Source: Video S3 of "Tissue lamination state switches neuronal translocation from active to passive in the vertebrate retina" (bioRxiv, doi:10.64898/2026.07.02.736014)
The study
The authors film bipolar cells, a type of retinal interneuron, in living zebrafish embryos, and test how cells born at the apical surface or below it change position after division.

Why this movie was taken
To follow unperturbed cells in a perturbed tissue. Cells from Tg(vsx1:GFP) donors (cyan, bipolar cells) were transplanted into Tg(hsp70:Stathmin1-mKate2) hosts (magenta, cells overexpressing the microtubule-destabilising protein Stathmin after heat shock). The legend lists Part A, an apically born cell (heat shock at 36 hours post fertilization), and Part B, a subapically born cell (42 hours). The opening card reads Part A; the file probably also contains Part B, but this is unsure. Imaging began about 4 h after heat shock, probably by light sheet microscopy every 5 min. Yellow dots mark tracked sister cells. The clock is probably hours:minutes. No scale is stated for this movie.

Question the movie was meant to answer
How do the tracked daughter cells change position over time within a retina overexpressing Stathmin?

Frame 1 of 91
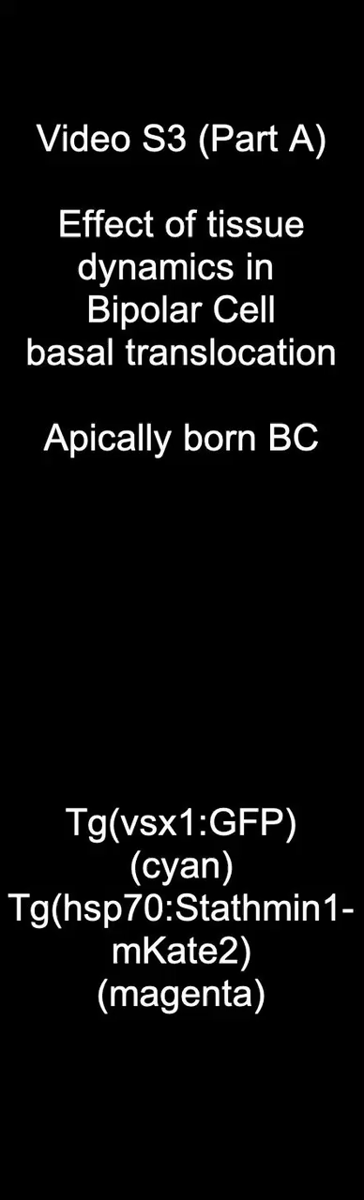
Bipolar cells are the interneurons that will relay photoreceptor signals to retinal ganglion cells, and in the zebrafish embryo they arise while the retina is still a crowded pseudostratified neuroepithelium. Work in the fish retina shows that committed vsx1-expressing progenitors can divide either at the apical surface, beside the pigment epithelium, or below it, within the forming inner nuclear layer. Daughters of an apical division must therefore move their cell bodies basally to reach that layer. Such movement could be driven from within the cell, by microtubules, actomyosin or an attached basal process, or imposed from outside, as neighbouring nuclei move and newborn neurons crowd in.

The transplant separates these possibilities. Donor cells report bipolar fate through vsx1:GFP and keep normal microtubules, while host cells make Stathmin1-mKate2 after heat shock; Stathmin sequesters tubulin dimers and promotes microtubule disassembly, which should disturb host nuclear movement and possibly division. If the donor daughters still move basally, cell-intrinsic machinery becomes more likely; if they stall or wander, the surrounding tissue probably matters.

No cells are visible yet: this title card only identifies the coming case as an apically born bipolar cell, so the state of donor and host remains unknown.

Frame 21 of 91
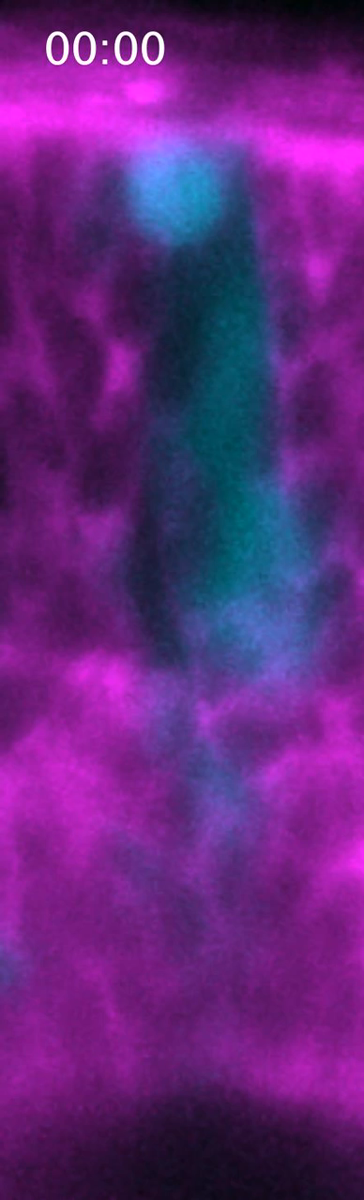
The donor bipolar progenitor is at the apical surface and has probably rounded up for mitosis: a compact, spherical vsx1:GFP-positive cell body lies directly beneath the bright apical border at 00:00. In neuroepithelia, nuclei approach this surface before division, and cortical actomyosin tension rounds the cell while the spindle forms. Neither a spindle nor two separate daughters can be resolved, so division itself is not yet shown.

Host cells fill the surrounding retina with Stathmin1-mKate2, confirming that the transgene is on. The small dark ovals among them are probably nuclei that exclude this largely cytoplasmic protein; expression does not by itself show how far their microtubules have been lost. Dimmer GFP-positive donor cells extend basally below the round cell, in a column with little mKate2. The perturbation is therefore mosaic: some immediate neighbours are probably unperturbed donor cells, and could still contribute local pushing or crowding. This starting position sets the reference for any later basal movement.

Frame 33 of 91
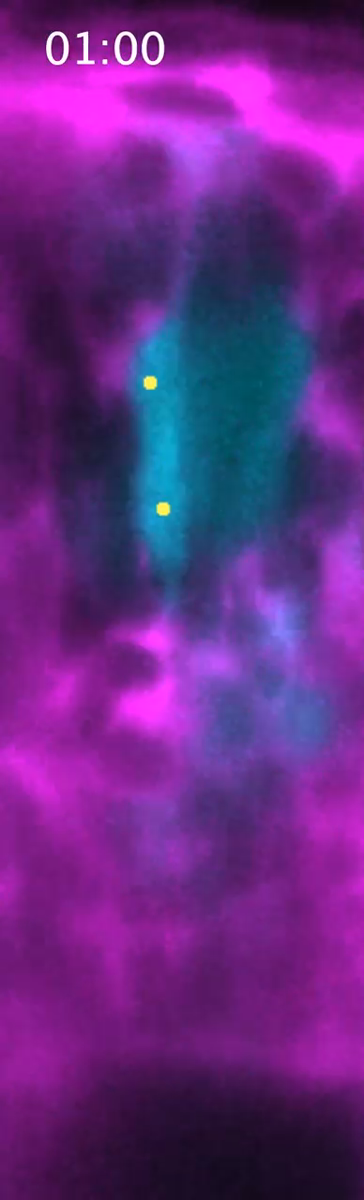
The progenitor appears to have divided within the first 5 minutes, and both daughters move basally almost at once, in the same direction. Two sisters are already marked together at the apical surface at 00:05, although the boundary between them is not resolved. By 01:00 they lie roughly a quarter and two-fifths of the way across the retina. Most of the descent takes place by 00:50; the leading sister makes an abrupt step of about a tenth of the retina's depth between 00:45 and 00:50, then slows, and the trailing one almost stops.

The cell bodies change from round to elongated and stack one behind the other, with a thin strand trailing apically and a tapered basal tip by 01:00. This suggests that they remain attached at the apical surface while moving the soma, as other newborn retinal neurons do.

The retinal borders shift far less than the sisters, so tissue drift cannot carry them. Such a sustained descent through Stathmin-expressing tissue favours machinery within the daughters, perhaps stabilised microtubules or actomyosin, over host microtubule-dependent pushing. It does not exclude crowding, since dim donor cells flank them and other cell bodies now occupy the vacated apical zone.

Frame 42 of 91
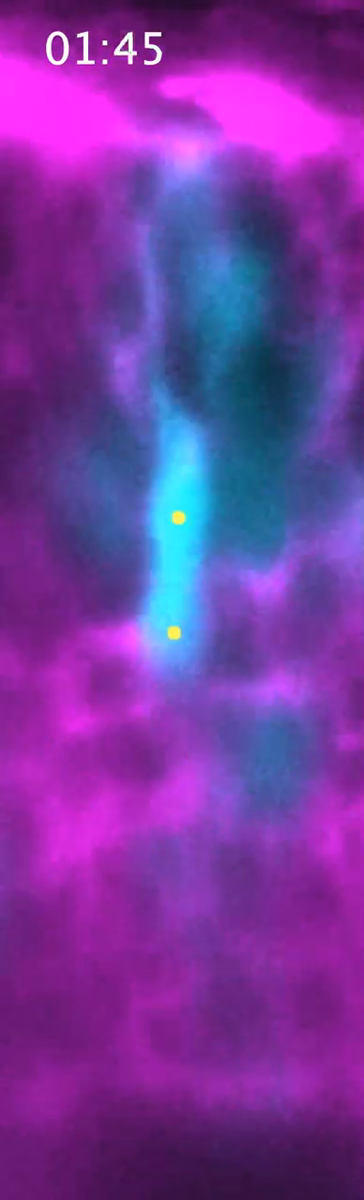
The sisters resume their basal descent, so the slowing by 01:00 was a pause, not an arrival. Both advance until about 01:20, when the leading sister nearly stops roughly halfway across the retina. The trailing one keeps coming, closes up behind it by 01:30, then slips back apically and settles with a gap again. That backward step suggests the motion has become less directed, with the pair probably adjusting position near the forming inner nuclear layer.

The sisters slide past the dim donor cell alongside, whose basal end shifts far less, so bulk tissue flow cannot explain the descent. This fits cell-intrinsic force, though local squeezing by neighbours remains possible. A thin GFP-positive process still runs toward the apical surface at 01:45, so the pair probably stay attached there as their somata move. Their vsx1:GFP signal brightens, perhaps through reporter accumulation as they differentiate, although better alignment with the imaging plane could do the same.

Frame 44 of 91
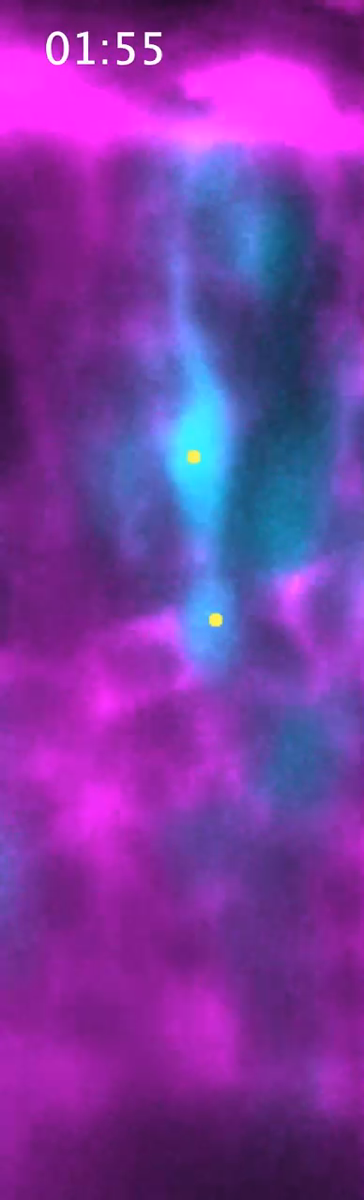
The sisters now separate, mainly because the trailing cell moves back toward the apical surface, while the leading sister holds near mid-retina. The trailing soma retreats steadily from 01:45 to 01:55, from about two-fifths to a third of retinal depth, widening the gap by about two-fifths, and becomes spindle-shaped. A narrow GFP-positive bridge between the somata is probably its basal process or the leading sister's apical process, rather than a persistent division bridge.

The adjacent dim donor cell's basal end barely shifts, so whole-tissue drift cannot explain this retreat. A donor cell nearer the surface also moves apically, so local relief of crowding could have let the trailing soma recoil. Tension in its apical process could equally pull it back. Host microtubule loss might loosen local packing, but the paper's own film of control cells also shows an apically born pair stepping back apically after reaching mid-retina, so such a retreat does not require Stathmin around the cells.

Both sisters dim within 5 minutes and the trailing one recovers in the next 5, too fast for turnover of stable GFP, so focal position rather than differentiation probably sets much of their brightness here.

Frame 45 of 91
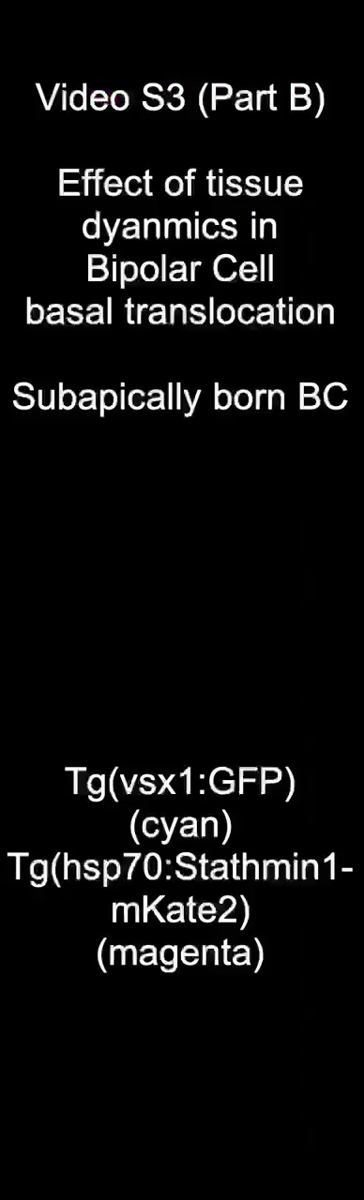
The case now changes to a bipolar cell born subapically, below the apical surface, so the first pair's final positions remain unknown: the film leaves them at 01:55, with the leading sister near mid-retina and the trailing one displaced back apically. No cells are visible on this card, which confirms that the file includes Part B.

Subapical daughters begin closer to the forming inner nuclear layer, so they may need a shorter basal journey, or mainly local repositioning. The host was heat-shocked later, at 42 hours, when the fish retina generally contains more postmitotic neurons and its layers are more advanced. Birth position and tissue age therefore change together, and a difference from the first pair could come from either. Directed basal movement here too would again favour forces within the donor cells; stalling or wandering would leave open a tissue contribution, or simply little distance left to travel.

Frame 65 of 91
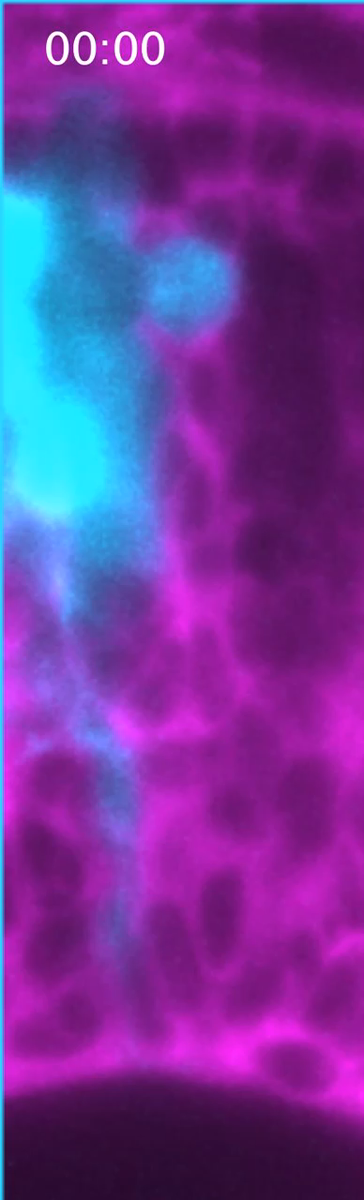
The bipolar progenitor in this case is poised below the apical surface, probably rounded for mitosis: one smooth, spherical vsx1:GFP-positive soma lies about a sixth of the way into the retina at 00:00. No tracking dot, spindle or pair of daughters is visible, so its identity as the tracked cell and its division remain inferred. A row of small host cells, perhaps forming photoreceptors, lies between it and the apical border. In the fish retina, committed vsx1-positive progenitors can divide this way without returning fully to the surface.

Host cells express Stathmin1-mKate2, but unevenly, and a dense cluster of donor cells touches the round cell on one side. The perturbation is again mosaic, so these GFP-positive neighbours could still push or crowd it. Thin GFP-positive processes run from the cluster to close to the basal surface, suggesting that some bipolar-lineage cells here still span most of the retina, although the faint basal stretch could belong to a second cell. Whether the round cell keeps such a process cannot be seen; in the paper's film of a control subapical division, the rounded progenitor does keep a thin basal one.

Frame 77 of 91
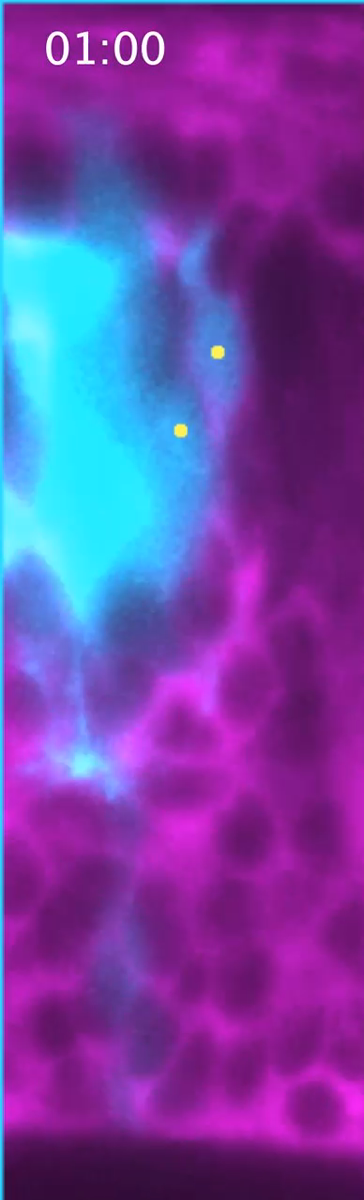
The subapical progenitor divides between 00:15 and 00:20, confirming the earlier inference: its round soma is replaced by two smaller round daughters side by side at almost the same depth. They hold that depth until about 00:30, then elongate and move basally by unequal amounts. The sister beside the donor cluster makes its largest advance between 00:40 and 00:45 and is nearly a third of the way across the retina by 01:00; the other reaches only a little over a fifth. A GFP-positive tip tapers apically from the trailing sister by 00:40 and ends near the photoreceptor row, suggesting a short apical process.

The basal retinal border also shifts basally, but the apical border and the base of the photoreceptor row beside the sisters barely do. The deeper retina is therefore stretching or tilting, and drift accounts for little of either sister's movement. The descent is shorter than the apical pair's, as might be expected from a deeper start. By 00:50 a GFP-poor cell body lies in the space behind the leading sister, so the two may have exchanged places. The leading sister's outline merges with the donor cluster, whose basal edge also advances, so shared movement or pushing remains possible.

The cluster's process brightens about three-fifths of the way across the retina, probably as an axon terminal forms in the future inner plexiform layer.

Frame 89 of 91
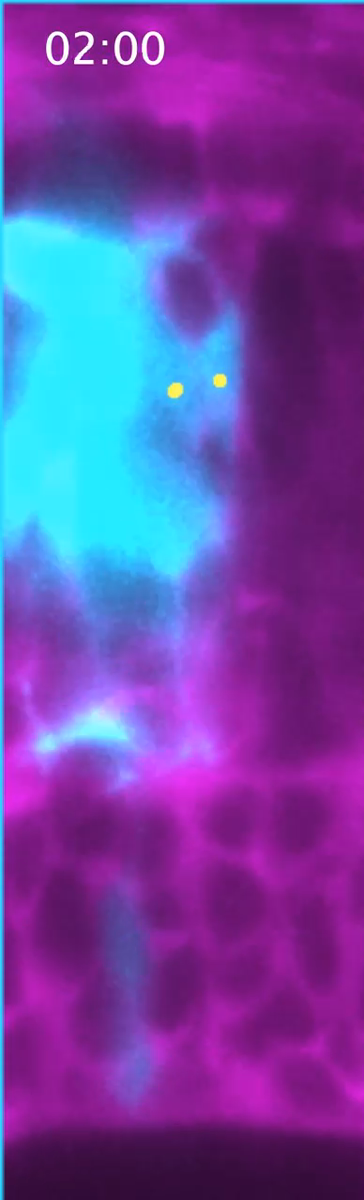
The subapical daughters have stopped making sustained basal progress and now reposition locally, ending almost level about a quarter of the way across the retina. The leading sister peaks at about a third of the depth at 01:10 to 01:15, slips back, then hovers; the trailing one drifts apically until 01:35, then drops abruptly by 01:50 and catches up. By 02:00 the leading sister appears to have moved apically and sideways toward the donor cluster, although merging outlines make that last step uncertain.

The whole retina shifts slightly apically at 01:20, which accounts for about half of both sisters' first slip, but it is nearly still during the later reversals, so those are local. As the trailing sister drops, an mKate2-outlined host cell becomes prominent just apical to it; it could push the soma or simply fill vacated space. Such back-and-forth suggests jostling or changing process tension near a suitable depth, rather than stalled directed migration.

The bright donor swelling about three-fifths of the way across broadens sideways by roughly half again by 02:00, supporting an axon terminal spreading in the forming inner plexiform layer; it need not belong to either sister.

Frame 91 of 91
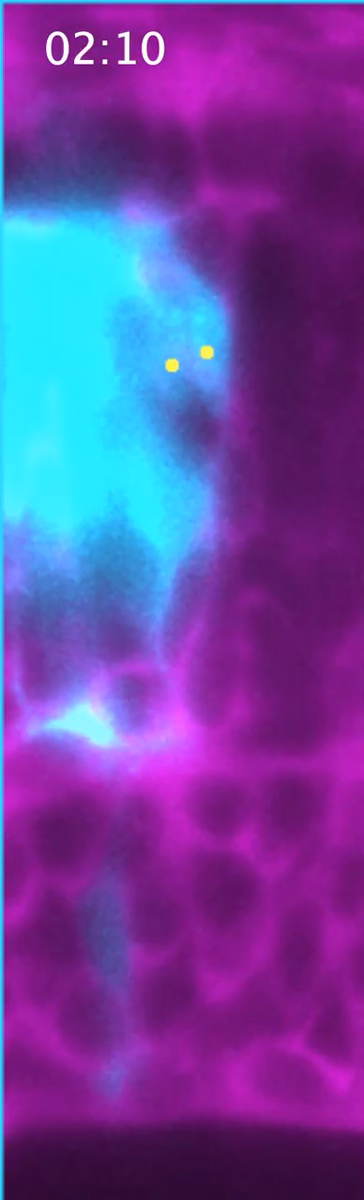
Both subapical sisters move back toward the apical surface, losing part of their earlier basal gain. The sister farther from the donor cluster rises first, by 02:05, then holds; the other follows more gradually. By 02:10 they lie side by side, just under a quarter of the way across the retina, still basal to their birth depth of about a sixth. The leading sister has given up about half of its greatest advance, while the trailing one keeps most of its smaller gain.

The retinal borders hold nearly still, so this is local movement. The mKate2-outlined cell just apical to them shrinks from view as they rise, while a GFP-poor cell body becomes more prominent beneath them. Neighbours probably exchanged space with the sisters, by pushing or filling, although cells leaving the focal plane could look similar.

The axon terminal changes shape beside a host cell but stays at the same depth, so it is probably still remodelling.

Thus the apical pair made a sustained descent before one sister slipped back, while the subapical pair mostly wandered. In the paper's film of control tissue a subapical pair likewise moves basally and then returns, in that case almost to its birth depth, so the return here cannot be assigned to Stathmin.

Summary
Bipolar cell daughters must place their somata in the inner nuclear layer while the retina is still filling with neurons. Here, vsx1:GFP donor cells did so among Stathmin1-mKate2 hosts, with other donor cells alongside.

In Part A, the progenitor sat round at the apical surface at 00:00, and two daughters were marked by 00:05. Both elongated and descended, reaching roughly a quarter and two-fifths of retinal depth by 01:00. The leading sister neared mid-retina by about 01:20. The trailing one followed, then slipped back apically to about a third of the depth by 01:55. Thin apical strands suggest attachment during soma movement.

In Part B, a progenitor about a sixth of the way into the retina divided between 00:15 and 00:20. Its daughters reached just over a fifth and nearly a third of the depth by 01:00, reversed repeatedly, and ended side by side just under a quarter of the way across at 02:10. The trailing sister thus ended about where it was at 01:00, while the leading one lost about half of its greatest advance. A nearby donor process meanwhile formed a probable axon terminal about three-fifths of the way across.

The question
The movie answers the descriptive question clearly over the hours shown, but its cause only partly. The apical daughters made a sustained basal descent (frames 21–42), then one moved back apically (frame 44). The subapical daughters made a short, uneven advance (frame 77), then repositioned back and forth, keeping a net gain of under a tenth of retinal depth (frames 89–91). Basal translocation can therefore proceed in a Stathmin-expressing retina, consistent with cell-intrinsic force in the apical pair.

The paper's control films give a reference, one pair each. A control apical pair descends to similar depth in a similar time and later steps back apically; a control subapical pair moves basally, then returns almost to its birth depth. The late reversals seen here are therefore not by themselves a Stathmin effect. Tissue forces are not excluded: donor neighbours adjoin both pairs and host microtubule loss is not shown. Birth position and heat-shock age also differ between the cases, each with one pair, and final positions are not reached.

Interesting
1. *Sisters behave differently.* The apical pair descends together, then only the trailing sister retreats (01:45–01:55). Unequal process inheritance or process tension could explain this; the retreat is clear, its cause a guess. Membrane labelling of both sisters, with laser cutting of apical or basal processes, would test it.

2. *An axon terminal may form partway along an existing process.* The donor process swells and brightens about three-fifths of the way across by 01:00 and spreads sideways by 02:10, while faint GFP continues toward the basal surface. Bipolar axons elsewhere can arise from neuroepithelial-like processes. I am fairly confident of a terminal, less so that the basal signal belongs to the same cell. Sparse membrane labelling with a synaptic marker would tell.

3. *Neighbours may exchange space with the subapical sisters.* A GFP-poor cell fills the space behind the leading sister as it advances (00:40–00:50). As both sisters later rise (02:00–02:10), an overlying host cell shrinks from view and a GFP-poor cell appears beneath. This could be pushing or passive filling, with low confidence because cells may leave focus. In mouse retina, slow basal drift of photoreceptor nuclei has been attributed to passive displacement by neighbours (PMC8356022). Three-dimensional nuclear tracking and ablation of one neighbour would distinguish these.

